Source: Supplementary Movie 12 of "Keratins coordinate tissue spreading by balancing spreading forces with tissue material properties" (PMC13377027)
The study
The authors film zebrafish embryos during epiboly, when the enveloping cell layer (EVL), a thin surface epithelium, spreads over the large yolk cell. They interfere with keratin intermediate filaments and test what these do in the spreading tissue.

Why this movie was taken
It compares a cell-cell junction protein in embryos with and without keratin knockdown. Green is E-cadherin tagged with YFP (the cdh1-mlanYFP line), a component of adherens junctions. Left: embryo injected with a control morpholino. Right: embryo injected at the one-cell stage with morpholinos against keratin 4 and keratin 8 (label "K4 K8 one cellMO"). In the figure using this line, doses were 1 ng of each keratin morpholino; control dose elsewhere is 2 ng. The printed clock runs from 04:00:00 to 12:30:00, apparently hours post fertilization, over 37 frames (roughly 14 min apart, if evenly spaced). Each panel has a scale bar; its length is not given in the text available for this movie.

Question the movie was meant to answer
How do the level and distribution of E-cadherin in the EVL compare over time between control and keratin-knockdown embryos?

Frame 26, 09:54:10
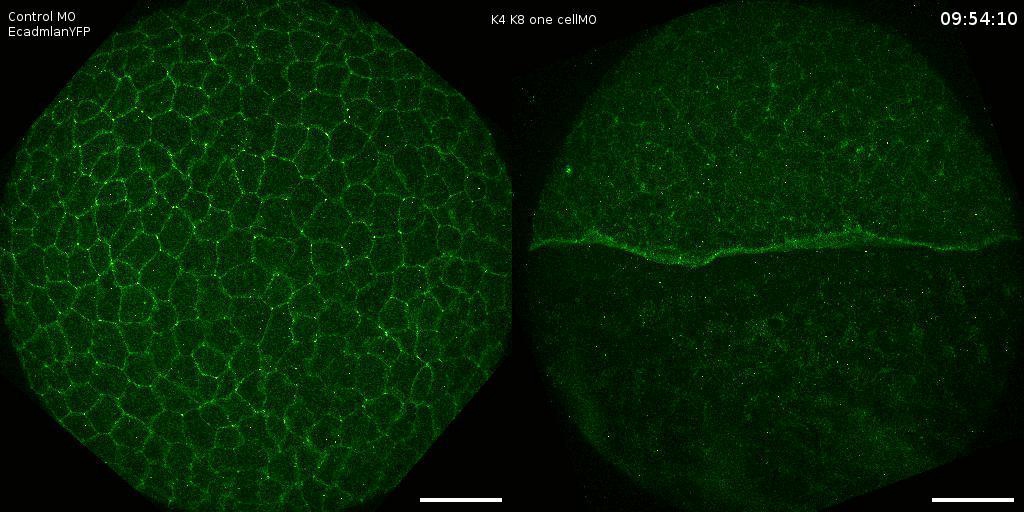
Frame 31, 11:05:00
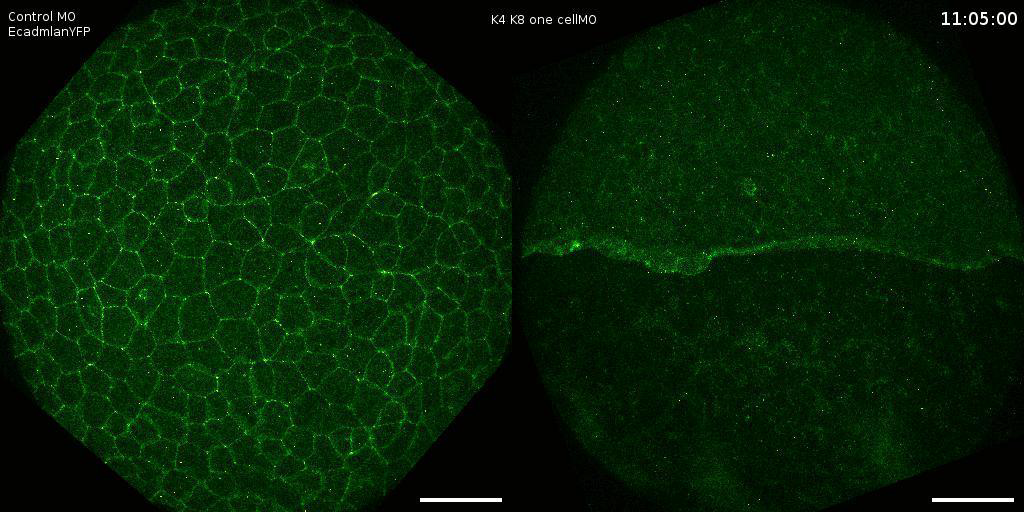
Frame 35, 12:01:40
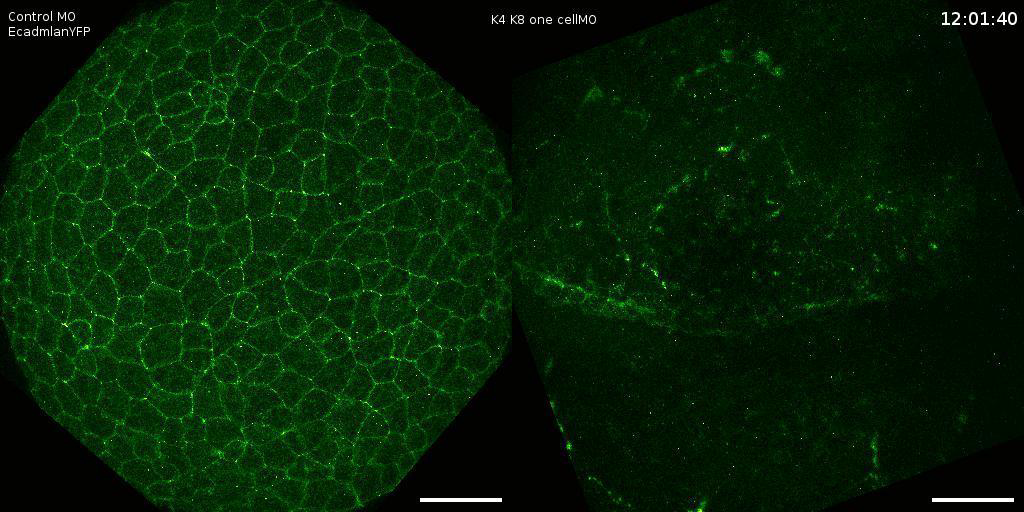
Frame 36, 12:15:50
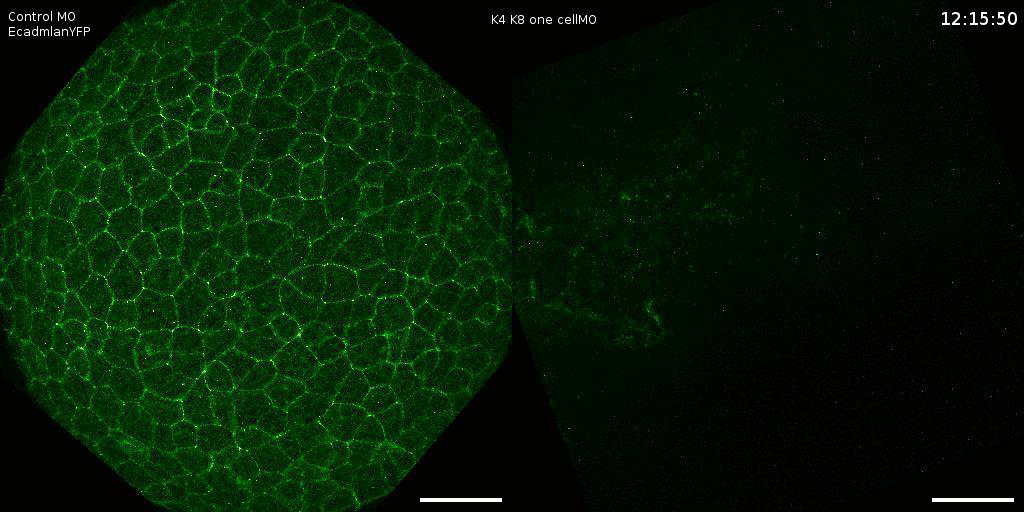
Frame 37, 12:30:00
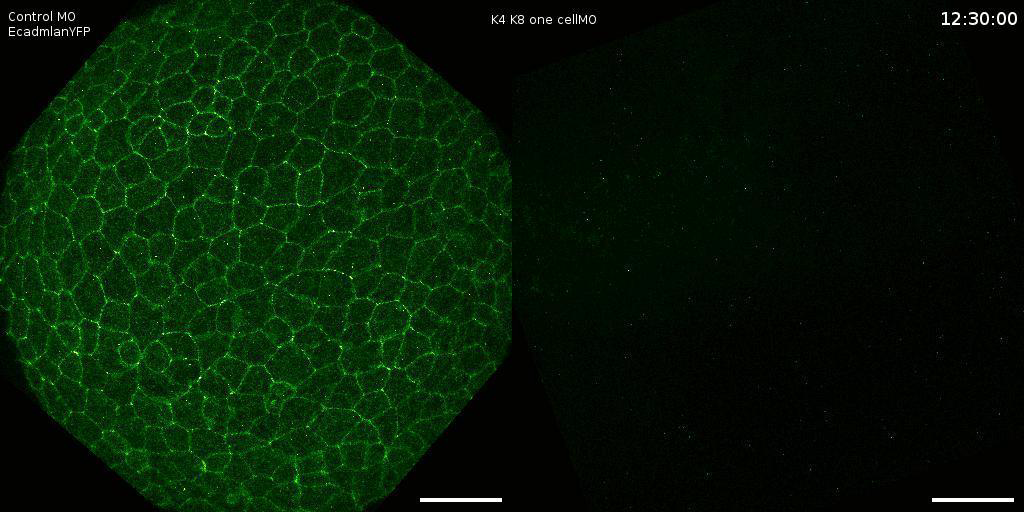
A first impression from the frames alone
A compact E-cadherin-rich cluster appears about 40 min before a hole opens close to the same place. Seen: a small rounded cluster appears in frame 30, becomes compact in frames 31 and 32, and a dark gap with bright fragments opens beside or at that site in frame 33, then widens. Inference: a rounding, dying or extruding cell could be the weak point from which a loaded, keratin-poor sheet tears. If so, rupture starts from one local defect and not from general disintegration. A coincidence of position in one embryo is possible.

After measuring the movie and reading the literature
Bright shrinking spot seen beside a later tear
In one keratin-depleted zebrafish embryo a small bright spot, about the size of a cell or smaller, appears about 43 minutes before a hole opens beside it, but the edge of the sheet was already breaking up before that hole and two similar spots in the same sheet faded without one, so there is no good evidence that the spot started the tearing.

Tests first. The claim that sheet rupture starts at one rounding or dying cell needs three things this film can check and two it cannot. The three went against it. The two, a nuclear or death marker and deliberate ablation, cannot be run here.

What is seen. In the keratin-depleted sheet a small bright body appears in frame 30, is the strongest interior blob through frame 33 (z 6.3-10.1), and shrinks from 383 to 80 px as its centre brightens. A dark hole appears in frame 33 at (727,174), z -4.1, with the body still on its rim at (749,176), about 22 px away. The observation stands, for one body in one embryo.

Against the interpretation. First, order: the edge band tangles at its left end in frame 31 and is fragmented at both ends in frame 32, before the hole; more gaps open on the right in frames 33-34. The body does appear one frame before the margin visibly fails, but at a different place. Second, specificity: of three compact spots lasting at least two frames in this sheet, only 1 of 3 had a hole beside it by frame 34; the other two faded. Third, repetition: in Movie 6 a compact cell followed over frames 55-63 lies inside a hole that opens in frame 64, but that is 1 of 6 compact bodies, where holes cover 9.6% of the region and about 0.6 would be expected, and 1 of 5 asterisked holes. A random point in Movie 12 would fall this near one chosen hole 2-5% of the time, which post-hoc choice and several tears weaken. Movies 8 and 14 end without rupture and Movie 13's morphant is too dim.

What it probably is. A contracting or extruding surface cell, in a sheet failing in several places, is the simplest reading. That it is extruding is inference. The authors' Referee Figure 1E plots about 3 extrusions per keratin-morphant clone against 0-1 in controls, so such cells are expected here, although those counts come from earlier stages. The paper reports rupture after junctional E-cadherin loss (Fig. 3E and G); Supplementary Fig. 3 adds only junction-protein averages. None maps cells to hole sites.

Nearest known. In Drosophila EGFR mutants, sporadic extrusion starts a cascade of tissue disintegration. What is left as new is only the pairing of position in two embryos, at counts chance can give. I put the seed reading at about 12%, with low interest. Hole-by-hole mapping at one-minute intervals across many morphants would settle it.

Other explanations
(1) The spot is the seed of the interior hole, though not of rupture as a whole (about 12%). For: 22 px, timing, one Movie 6 parallel. Against: the hole opens beside it and the spot persists on the rim; the margin failed before the hole; 1 of 3 and 1 of 6 counts. (2) Pure coincidence of position (about 18%); it overlaps with the best explanation, differing only in that the spot and hole share no common weakening. For: post-hoc choice, several holes, chance-level Movie 6 count. Against: single-hole chance 0.02-0.05. (3) A dividing cell or a deep cell seen through the projection (about 5%). For: a control-panel clump at frame 21 (299,268), z 5.3, looks by eye to resolve into small neighbouring cells by frame 22; the rebuttal plots more divisions in morphant clones. Against: four frames of steady shrinkage and no daughters seen. (4) Imaging artefact, under 1%.

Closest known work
Nearest opened: PMC13377027 (source): same morphants; rupture after junctional E-cadherin loss and more extrusions in morphant clones; does not place extrusions at hole sites. Nearest for mechanism, opened: PMC10108703: in Drosophila EGFR mutants sporadic apical extrusion initiates a cascade of extrusions, with massive tissue disintegration; differs in animal, gene and demonstrated apoptosis dependence. Left as new: only the position pairing of a compact body with one hole, in 2 embryos, at chance-compatible counts. Also opened: PMC2700972: epcam mutants given E-cadherin morpholino lose EVL adhesion and lyse at mid-gastrulation; mutant skin at 16 hpf has ruptured EVL with rounded, piled-up cells. PMC8034978: in rab25 mutant EVL, mitosis or basal extrusion appears to pull open cytokinetic bridges; bridges, not the sheet. Abstract or opening only: PMC5730563 (grhl3 loss, embryonic rupture); PMC13469578 (model of spontaneous holes in monolayers).

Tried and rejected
Tests the claim needs and their outcome. (a) Are similar spots usually followed by a hole? Came out against: 1 of 3. (b) Do holes elsewhere open at compact bodies more than chance? No excess: 1 of 6 with 9.6% area. (c) Does the hole precede failure elsewhere? Against: margin first. (d) Cell identity or death, one-minute imaging, ablation at the site: cannot be run on this film. Measurements set aside: phase correlation gave small, inconsistent shifts, so no drift-corrected distance is claimed. A first Movie 6 segmentation failed through a low threshold and saturated green; redone in red. An automatic search for small dark gaps before the Movie 6 holes found none at its threshold, although gaps are visible by eye in frames 62-63, two near later holes; not quantified. Movie 6's compact cell shrinks little (527 to 432 px, frames 57-63), less than the Movie 12 cluster, and reports keratin, not E-cadherin.

